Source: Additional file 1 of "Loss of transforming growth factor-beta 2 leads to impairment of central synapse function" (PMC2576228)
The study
Mice lacking the secreted signalling protein TGF-β2 were already known to die around birth. The authors examine nerve-muscle junctions of the diaphragm, and synapses in the brainstem, in knock-out embryos and littermates at embryonic day 18.5.

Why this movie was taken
It is part of the test of nerve-to-muscle transmission. Diaphragm muscle was dissected and kept in oxygenated Ringer's medium at 26–28°C. The phrenic nerve stump was stimulated supramaximally through a suction electrode at 1 and 20 Hz while the hemidiaphragm was recorded on videotape. There is no fluorescent marker; the fine lines are muscle fibres. The file covers knock-out and control hemidiaphragms; controls in these experiments were mostly heterozygous, with one wild type. The first and last frames differ in view and brightness, so it probably holds several clips. Which clip is which genotype or frequency is not known from these two frames. Scale, frame interval and stimulus times are not given.

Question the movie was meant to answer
Does the muscle respond when its nerve is stimulated at each frequency, and does the muscle's response or appearance differ between knock-out and control?

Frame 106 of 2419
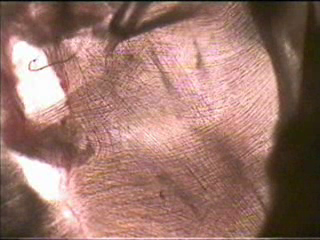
This is an embryonic hemidiaphragm, and the title card that opens the recording names it as TGF-β2 knock-out. The muscle is a thin sheet of striated fibres that normally run from the rib margin to the central tendon and would pull air into the lungs at birth. The phrenic nerve drives it. An action potential lets calcium into the motor terminals, acetylcholine is released onto receptors midway along the fibres, and the resulting muscle action potential frees calcium from the sarcoplasmic reticulum so the fibres shorten. At E18.5 these synapses are still maturing; mouse junctions are known to have more than one motor input even at birth (PMC7495279).

Stimulating the nerve stump tests this whole chain. At 1 Hz each impulse should give a separate twitch; at 20 Hz slow fetal fibres would probably fuse their twitches into a sustained contraction, if the terminals keep releasing. A silent muscle would not by itself identify the failing step, since no direct muscle stimulation is described.

Here the mutant's fibres form an orderly, largely parallel array that fans toward the curved, dark-bordered margin, so a fibre sheet has formed and aligned without TGF-β2. Crossing striations in the middle suggest overlapping layers or folds. The fibres near the margin look fairly straight, without obvious bunching, which fits a resting muscle, but one frame cannot exclude contraction.

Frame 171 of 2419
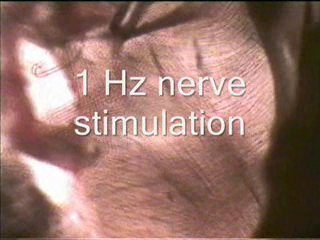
The knock-out muscle gives its first twitch, and the movie's own caption places this in the 1 Hz test. The sheet lies still until shortly before the current frame, supporting the earlier reading of a resting muscle. Then the tissue around the clear gaps and the curved margin are drawn toward each other, cutting the span by about a fifth, while the dark instrument at the top barely shifts. By the current frame the fibres are already lengthening fast and have regained roughly two-thirds or more of the loss; the doubled filament and smeared fibres show them caught in that return. Opposing movement of the two sides fits active shortening better than a bumped preparation.

This is probably a single twitch: one phrenic impulse releases acetylcholine, enough fibres reach threshold, and a brief calcium pulse drives their cross-bridges before the sarcoplasmic reticulum takes the calcium back. If so, transmission works in this hemidiaphragm without TGF-β2, at least in part. Stray current exciting the muscle directly remains possible, and a second, stimulus-paced twitch has not been seen yet.

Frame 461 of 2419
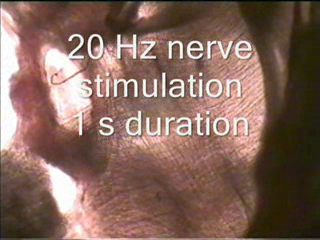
The knock-out muscle follows its nerve twitch by twitch at 1 Hz, then enters its first 20 Hz contraction. After completing its first relaxation it shortens eight more times, each by about a sixth, with clear lengthening between. The shortenings come every 25 frames, the regular spacing expected of pacing at the captioned 1 Hz if the file runs at 25 frames per second. Their size stays nearly constant, so each impulse still seems to bring a similar share of fibres to threshold. About four-fifths of each shortening is undone within 0.2 s. Rest length between twitches nevertheless creeps down by one to two per cent, perhaps because calcium clearance or elastic return is not quite finished before the next impulse.

A scene change then leads to a new clip of the same muscle, which rests while the 20 Hz, 1 s caption appears. Shortly before the current frame the gap-bordering tissue and the curved margin come together quickly, again by about a sixth, and stay together with scarcely any give for over half a second so far. No twitch lasted so long, so these are probably fused twitches, with acetylcholine release outpacing calcium clearance. Shortening is no clearly greater than at 1 Hz, though length is not force. Paced twitching makes working transmission likelier; direct excitation by stray current is not excluded.

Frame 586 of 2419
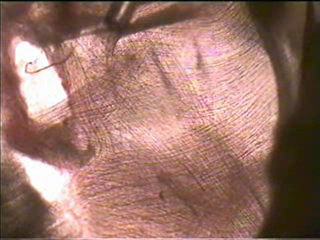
The knock-out muscle ends its first 20 Hz contraction, relaxes and then rests. At first it stays short with only a slight give, so the whole hold lasts close to the captioned 1 s. Then tissue around the clear gap and the curved margin move apart quickly, undoing half of the remaining shortening in about 0.3 s, and a slower part follows over roughly another second. The movement in opposite directions argues against the whole preparation drifting. Probably the impulses stop, calcium is pumped back into the sarcoplasmic reticulum, cross-bridges detach, and stretched attachments and connective tissue pull the passive fibres out.

For the rest of the interval the fibres lie long and sharply outlined, with no renewed shortening. No further 1 Hz twitches appear, so the contraction at the caption was the 20 Hz response rather than a leftover twitch. Because the muscle held and then let go quickly, terminals apparently kept releasing enough acetylcholine for most of the train, although length is not force. The quiet that follows most simply means that no impulses are arriving.

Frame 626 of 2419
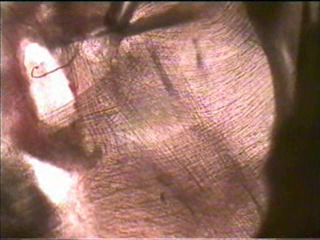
The knock-out muscle contracts again and holds most of its shortening before relaxing, so it answers a second 20 Hz train. About six seconds after the first train began, tissue around the clear gaps and the curved margin draw together quickly, reducing the span by about a sixth. The muscle stays near that length for roughly 0.6 s, gives back a little, and then lengthens faster. In the current frame the fibres are still lengthening, about 4% short of rest.

Probably each phrenic impulse releases acetylcholine before calcium from the last has been cleared, so twitches fuse. The faster lengthening would begin when impulses stop and the sarcoplasmic reticulum takes up calcium. The small give before it may mean that some fibres drop out or weaken late in the train, but most of the shortening persists, so terminals seem to keep releasing. Length is not force, and small ripples could be missed.

The repeat at full size shows that terminals and fibres recovered during the pause.

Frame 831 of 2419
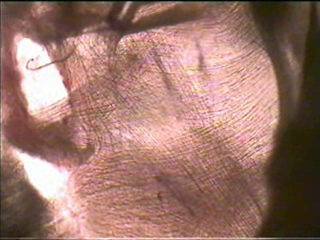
The knock-out muscle completes its relaxation and then stays at rest. The tissue around the clear gaps and the curved margin separate by about 4% more, mostly early in the interval, with a small slow remainder. After that the span holds steady. This supports the earlier reading that the fibres were still lengthening at the last note.

The slow tail probably reflects the last calcium being pumped back into the sarcoplasmic reticulum, cross-bridges detaching, and elastic attachments and connective tissue drawing the fibres out. The return to the pre-train length argues against a lasting contracture.

No further shortening appears, so there is no sign of spontaneous or after-train contraction as large as a twitch. Partway through, the instrument and the tissue beside it shift slightly and stay shifted; because the span does not change, this is a nudge rather than a contraction. The quiet most simply means that no impulses are arriving; without a stimulus marker it says nothing about fatigue.

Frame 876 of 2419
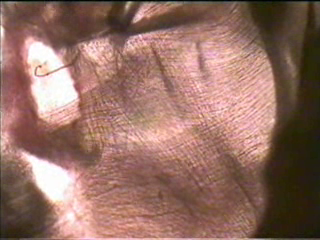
The rested knock-out muscle contracts a third time under 20 Hz and holds its shortening, although no new caption marks it. Tissue around the clear gaps and the curved margin come together quickly, cutting the span by somewhat more than a sixth. The muscle stays short for about a second with only a slight outward give, then lengthens faster; about two-thirds of the shortening is undone in the current frame.

This fused contraction probably again reflects acetylcholine release repeated before calcium can be cleared, and its length matches the captioned 1 s. The response is at least as large as the two before, after a rest of nearly ten seconds from the start of the last train, which suggests that terminals restocked releasable vesicles and fibres stayed excitable. The slight give could be weakening release, muscle fatigue or early relaxation. Unloaded length cannot separate these, and direct stimulation by stray current remains possible.

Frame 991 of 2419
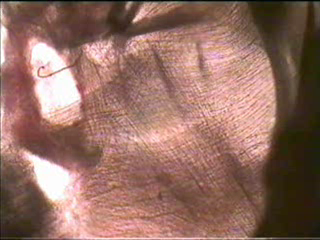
The knock-out muscle finishes relaxing, rests, then answers a fourth 20 Hz train, but this time it cannot hold its shortening. At first the gap-bordering tissue and the curved margin separate by the last few per cent and hold still. They then draw together by about a sixth, as in earlier trains. Within about a second the muscle slips back in small steps until only some 10% of shortening is left, and then lengthens faster; it is about 7% short in the current frame. The dark tissue beyond the gap is hauled along with the fibres, so the sheet transmits force to its attachments.

The full initial response shows that terminals and fibres had recovered enough to start strongly, even after a rest only about half as long as the previous one. The sag is larger than the slight give of earlier trains. Immature terminals may release less acetylcholine as impulses continue, so some fibres drop out. Muscle fatigue is as likely: in other work E15.5 mouse diaphragm failed to maintain maximal shortening during 30 s at 20 Hz, while nerve impulses up to 20 Hz were still converted into muscle action potentials (PMC5130989).

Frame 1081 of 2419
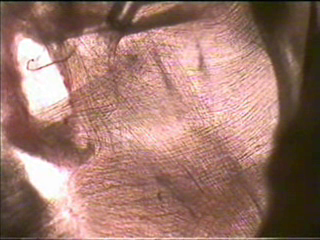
The knock-out muscle finishes relaxing from its fourth train and then rests. The gap-bordering tissue and the curved margin move apart, lengthening the sheet by roughly 7–8%. Nearly all of this comes at the start, a slight remainder follows, and then the fibres lie still and sharply outlined. The fast phase followed by a small tail resembles the earlier relaxations, so calcium reuptake and cross-bridge detachment have probably not slowed noticeably after repeated activation.

The sag during the last train therefore left no contracture and no lasting loss of rest length. No twitches appear in the quiet, as expected between separate, well-spaced trains. The rest most simply reflects a pause in stimulation, but failed transmission cannot be excluded until the muscle responds again.

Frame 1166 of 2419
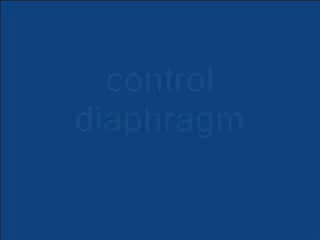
The knock-out muscle answers a fifth train, so the last rest was a pause in stimulation rather than failed transmission. The gap-bordering tissue and the curved margin come together quickly, shortening the span by about a sixth. The muscle then slips back to roughly 11–12%, stays there briefly, and lengthens faster toward rest about a second after the start. This sagging hold repeats that of the train before, with acetylcholine release or the fibres' own pull probably weakening while impulses continue. Full relaxation afterwards suggests that calcium reuptake still works after repeated activation.

The recording then gives way to a title reading "control diaphragm", which closes the knock-out part. The mutant muscle has twitched at 1 Hz and given five fused contractions at 20 Hz, so loss of TGF-β2 has not abolished nerve-evoked contraction at either frequency, barring direct excitation by stray current. Whether response size, timing or sag differs between genotypes awaits the other muscle, and length cannot measure force.

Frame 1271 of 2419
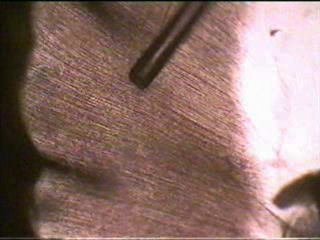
The recording now moves to the control hemidiaphragm, named by the "control diaphragm" title that precedes it just as the knock-out title preceded the first muscle. Whether this control is heterozygous or wild type is not stated.

The control fibres run nearly parallel and straight from the scalloped, dark-bordered margin, probably the rib side, to a bright fibre-free area that is probably thin central tendon or open bath. Their sharp outlines fit a resting muscle, but one frame cannot exclude contraction. The blunt tube ending over mid-sheet may be the suction electrode, since the phrenic nerve normally enters about there.

Both muscles therefore have aligned fibre sheets, so no gross loss of fibre organisation is apparent in the knock-out. The views differ and no scale is given, so fibre size and sheet thickness cannot be compared. The control's response to its nerve has not yet been seen.

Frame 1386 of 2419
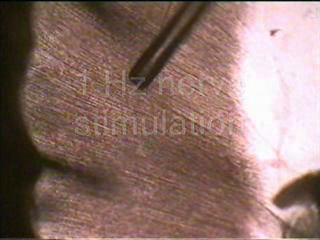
The control muscle stays at rest while its 1 Hz caption appears and fades. Neither the rib-side margin nor the opposite fibre edge shifts, and the fibres keep their straight course beside the tube, so the earlier reading of a resting muscle is supported. The steady length also shows no spontaneous contraction or contracture, as expected if the fibres are polarised and calcium is held in the sarcoplasmic reticulum.

The caption most likely announces stimulation that has not yet begun, since the knock-out muscle also lay still before its first twitch. By the spacing of the knock-out's 1 Hz twitches this interval lasts between four and five seconds, and pacing would have given several shortenings with visible relaxation tails; none occurs. Failed nerve excitation remains possible. This quiet is therefore not evidence of a difference between genotypes, but it gives a stable resting length against which to judge the control's response.

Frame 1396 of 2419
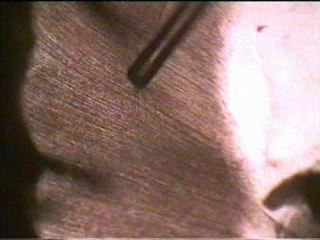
The control muscle answers its nerve for the first time with a fast, reversible shortening, probably the first 1 Hz twitch. Within a few frames the far fibre edge is pulled toward the rib-side margin, which moves inward slightly, and the span falls by a little over a fifth. The muscle then regains about two-thirds of that loss within 0.2 s and is still about 7% short in the current frame.

One impulse's calcium release followed by reuptake and cross-bridge detachment would explain this course, with no hold as in the earlier trains. The bright area's faint strands and speck travel with the fibres, so it is attached membrane, probably central tendon, rather than open bath. Fine strands appear at the tube tip at peak shortening and the tip itself is tugged toward the rib side, so tube and tissue are coupled. This fits a suction electrode holding the nerve stump, though a crease would look similar.

The earlier quiet therefore preceded stimulation. The twitch resembles the knock-out's, but the views differ, and direct excitation remains possible.

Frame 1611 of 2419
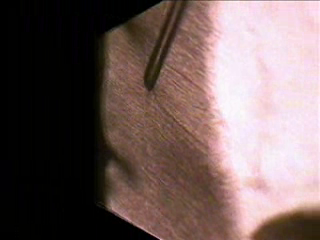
The control muscle twitches eight more times at 1 Hz, one shortening every 25 frames, the same spacing as in the knock-out. The fibres first lengthen further, then the tendon-side edge is pulled toward the rib-side margin again and again. Each time the span falls by almost a fifth, and roughly three-quarters of this is undone within 0.2 s. Central tendon and the dark tissue beyond it are hauled along, so force reaches the attachments.

The near-equal shortenings suggest that successive nerve impulses still release enough acetylcholine to bring a similar share of fibres to threshold. Rest length between twitches creeps down by about 3%, mostly over the first few, so relaxation is not quite finished before the next impulse. The knock-out showed a smaller creep. These are separate, paced twitches rather than fusion, though stray current is not excluded.

The thin strand from the tube tip bows when the fibres shorten, as a slack nerve branch or a crease would.

The narrower muscle now is a tilting scene transition, not contraction. Both genotypes thus follow 1 Hz with broadly similar shortening; the control's 20 Hz response remains to be seen.

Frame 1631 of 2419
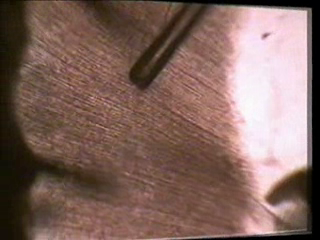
The control muscle shows no identifiable twitch here, because a turning scene transition carries the recording from one clip to the next and changes its apparent width. Relative length cannot be measured until the turn is complete.

The tube ending over mid-sheet, the notched rib-side margin, the frayed tendon-side fibre edge and the dark tissue beyond the tendon all reappear in the same arrangement, so this is almost certainly the same hemidiaphragm. Its fibres now run straight and sharply outlined, and the thin strand from the tube tip is also nearly straight, whereas it bowed during the twitches. Both fit a muscle that has relaxed, with calcium probably back in the sarcoplasmic reticulum.

A similar turn separated the knock-out's 1 Hz and 20 Hz tests, so the new clip probably begins the control's 20 Hz test, though no caption has appeared yet. Because an unknown time may separate the clips, this rest says nothing about how quickly terminals or fibres recover.

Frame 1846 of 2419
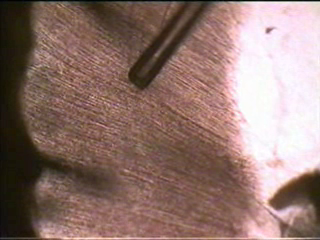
The control muscle now gives a held contraction in its 20 Hz, 1 s clip, so both genotypes respond at both frequencies. It rests while the caption is shown. As the caption fades, the tendon-side fibre edge is drawn toward the rib-side margin, which moves slightly inward, and the span falls by a little over a fifth. The muscle settles almost at once to 18–19% short and holds that length until about a second after the start, then lengthens rapidly, with a slow remainder of a few per cent over the next seconds. The tendon, its speck and the dark tissue beyond are hauled along.

A train of phrenic impulses probably releases acetylcholine faster than the fibres clear calcium, so twitches fuse, and reuptake follows when it stops. The flat hold suggests that transmission keeps up through this train. The small early give may be recoil after the fast start. Shortening resembles the knock-out's first train and the control's own twitches; nearly unloaded length may hide force differences. The strand at the tube bows again and then straightens, so its slack follows fibre length.

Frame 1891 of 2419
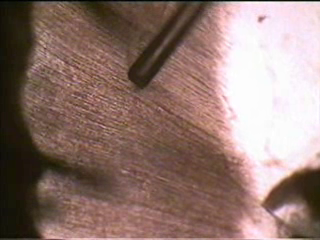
The control muscle contracts again and holds its shortening, a second fused response of the kind expected of a 20 Hz train, starting about five seconds after the first. The tendon-side fibre edge moves quickly toward the rib-side margin, cutting the span by about a fifth, and stays within a few per cent of that length for about a second. The fibres then lengthen rapidly, and roughly three-quarters of the lost length is back in the current frame. Tendon and the dark tissue beyond it follow throughout.

Probably each phrenic impulse releases acetylcholine before calcium from the last is cleared. The abrupt release of the hold suggests that the impulses stopped, rather than that terminals gradually failed.

The knock-out also held its first three trains for about the captioned 1 s, so both muscles can sustain output that long. Its later trains sagged more than this one, but the number and spacing of trains differ, and unloaded length is too insensitive to make that a genotype difference.

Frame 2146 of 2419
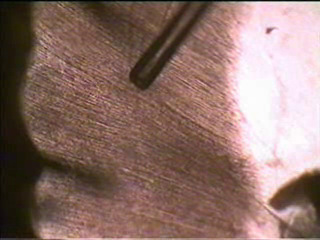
The control muscle finishes relaxing from its held contraction and then rests. The tendon-side fibre edge moves away from the rib-side margin, lengthening the sheet by about 5–7%. About half of this comes in the first half second, and the rest creeps in over several seconds, before tendon, speck and the dark tissue beyond settle with it. Probably the sarcoplasmic reticulum clears the last calcium, cross-bridges detach, and elastic attachments draw the fibres out; so slow a tail suggests that passive elastic recovery contributes. The knock-out showed the same fast phase and a smaller slow tail, so it relaxes no more slowly than the control here.

For the rest of the interval the length holds steady, so there is no contracture or sign of after-train activity. Another held contraction or twitch would have left some of its relaxation visible, and none does. The quiet most simply reflects a pause between trains; whether terminals and fibres have recovered can be judged only from another response.

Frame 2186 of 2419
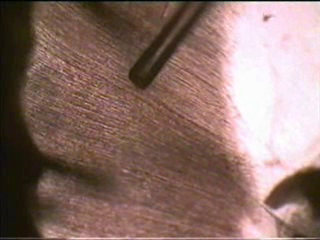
The control muscle answers again after its pause, so that quiet was an interval between trains rather than failed transmission, but it no longer holds its shortening. The tendon-side fibre edge is pulled rapidly toward the rib-side margin, cutting the span by about a sixth. Within about half a second it slips back to 8–10% short, stays nearly there, and then lengthens. It is about 3% short now, with tendon, speck and the dark tissue beyond following throughout.

The contraction lasts about 1 s and is probably another 20 Hz train. The large early give could mean that some terminals release less acetylcholine after the first impulses, so fewer fibres reach threshold, or that the fibres themselves tire. Recoil is less likely, because the shortening is kept for at least 0.2 s before it slips. The steadier hold afterwards argues against complete failure.

This train follows the longest rest yet in this muscle, so the sag is not simply a lack of recovery time. The knock-out's later trains sagged too, but less, so sagging cannot be put down to loss of TGF-β2.

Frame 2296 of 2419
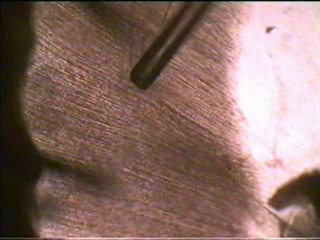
The control muscle completes its relaxation and then rests, again with no lasting contracture. The tendon-side fibre edge moves away from the rib-side margin, lengthening the sheet by roughly 3–4%. Part of this comes at once, a slower remainder follows over a few seconds, and then fibres, tendon, speck and the dark tissue beyond lie still.

The fast phase with a slower tail repeats this muscle's earlier relaxations and those of the knock-out. The sarcoplasmic reticulum therefore probably still clears calcium well after several contractions, letting cross-bridges detach while elastic attachments draw the fibres out.

No further shortening appears, which most simply means that the nerve is between trains or stimulation has ended. This quiet says nothing about transmitter release, and it leaves the comparison unchanged: both genotypes shorten at both frequencies and return to rest.

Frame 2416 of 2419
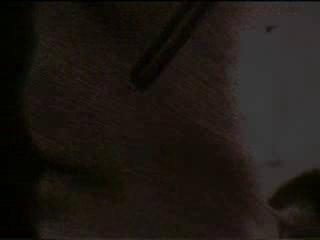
The control muscle gives a fourth fused response and relaxes, so the rest in the last note was another pause rather than the end of stimulation or failed transmission. The tendon-side fibre edge, tendon and dark tissue beyond are drawn toward the rib-side margin, shortening the span by about a fifth, as much as a single twitch. The muscle then slips back quickly to about 8–10% short, gives a little more unevenly for over half a second, and about a second after the start lengthens abruptly. A small slow remainder follows, and the fibres lie at rest until the recording fades out.

This is probably a 20 Hz train in which the first impulses activate the sheet fully and later ones do not. Falling acetylcholine release or tiring fibres could both explain the sag, and the fast final relaxation suggests that impulses continued until then.

The knock-out gave nine twitches at 1 Hz and five fused contractions at 20 Hz; the control gave nine and four. Both recovered their length and both sagged in their later trains. Loss of TGF-β2 did not abolish nerve-evoked contraction, barring stray current; subtler deficits in release or force remain untested.

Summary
The phrenic nerve makes the diaphragm shorten through a chain of steps: acetylcholine release, muscle action potential, calcium release from the sarcoplasmic reticulum and cross-bridge pulling. Calcium reuptake and elastic attachments then restore length. The movie shows only movement; this chain is known from other work.

The first hemidiaphragm is titled TGF-β2 knock-out. It rested at frame 106 and then twitched nine times under the 1 Hz caption (frames 166–366), each time shortening by about a sixth to a fifth. At 20 Hz it gave five contractions of about 1 s, starting near frames 446, 591, 836, 956 and 1086. It held the first three with modest give; the last two sagged by about a third before relaxing.

The second muscle is titled control. It also twitched nine times (frames 1391–1591), by about a fifth, and gave four 20 Hz contractions starting near frames 1726, 1851, 2151 and 2301. It held the first two; the last two lost more than half of their shortening within a second. Both muscles regained their length between trains. Twitches come every 25 frames, so the file probably runs at 25 frames per second.

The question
The movie answers the main part. Both muscles respond to nerve stimulation at both frequencies: the knock-out at frames 166–366 (1 Hz) and 446–1116 (20 Hz), the control at frames 1391–1591 and 1726–2326. Twitch size, 20 Hz peak shortening and fast relaxation are broadly similar, and both have aligned fibres (frames 106, 1271). The knock-out's late trains sag no more than the control's. TGF-β2 is therefore not required for nerve-evoked contraction at E18.5.

Only one muscle of each kind is seen, the control's exact genotype is not given, and views and train spacing differ. Without a blocker, direct excitation by stray current is not excluded. Length cannot reveal modest deficits in force or transmitter release.

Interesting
1. Single twitches shortened each muscle about as much as 20 Hz trains did. The attachments may limit movement, or one impulse may already recruit nearly all fibres. The similarity is fairly sure, the cause unsure. Test: isometric force at 1 and 20 Hz, with endplate potentials and direct muscle stimulation.

2. Later trains started strongly but sagged in both genotypes (knock-out frames 956–986 and 1086–1111, control frames 2151–2176 and 2301–2326), even after a long rest in the control. The sag is clear; its cause is not. Immature terminals may release less acetylcholine, or the fibres may tire: E15.5 diaphragm cannot maintain full shortening during 30 s at 20 Hz, although impulses up to 20 Hz still evoke muscle action potentials (PMC5130989). Test: intracellular endplate and action potentials through repeated trains, compared with direct stimulation, in several animals per genotype.

3. Striations cross in the middle of the knock-out (frames 106, 831) but run nearly parallel in the control (frame 1271). This could be a fold, overlying muscle, a different region or altered fibre layering. The crossing is clear; a genotype effect is very uncertain. Test: matched whole mounts and sections stained for myosin, with nerve and endplate markers, scored blind.

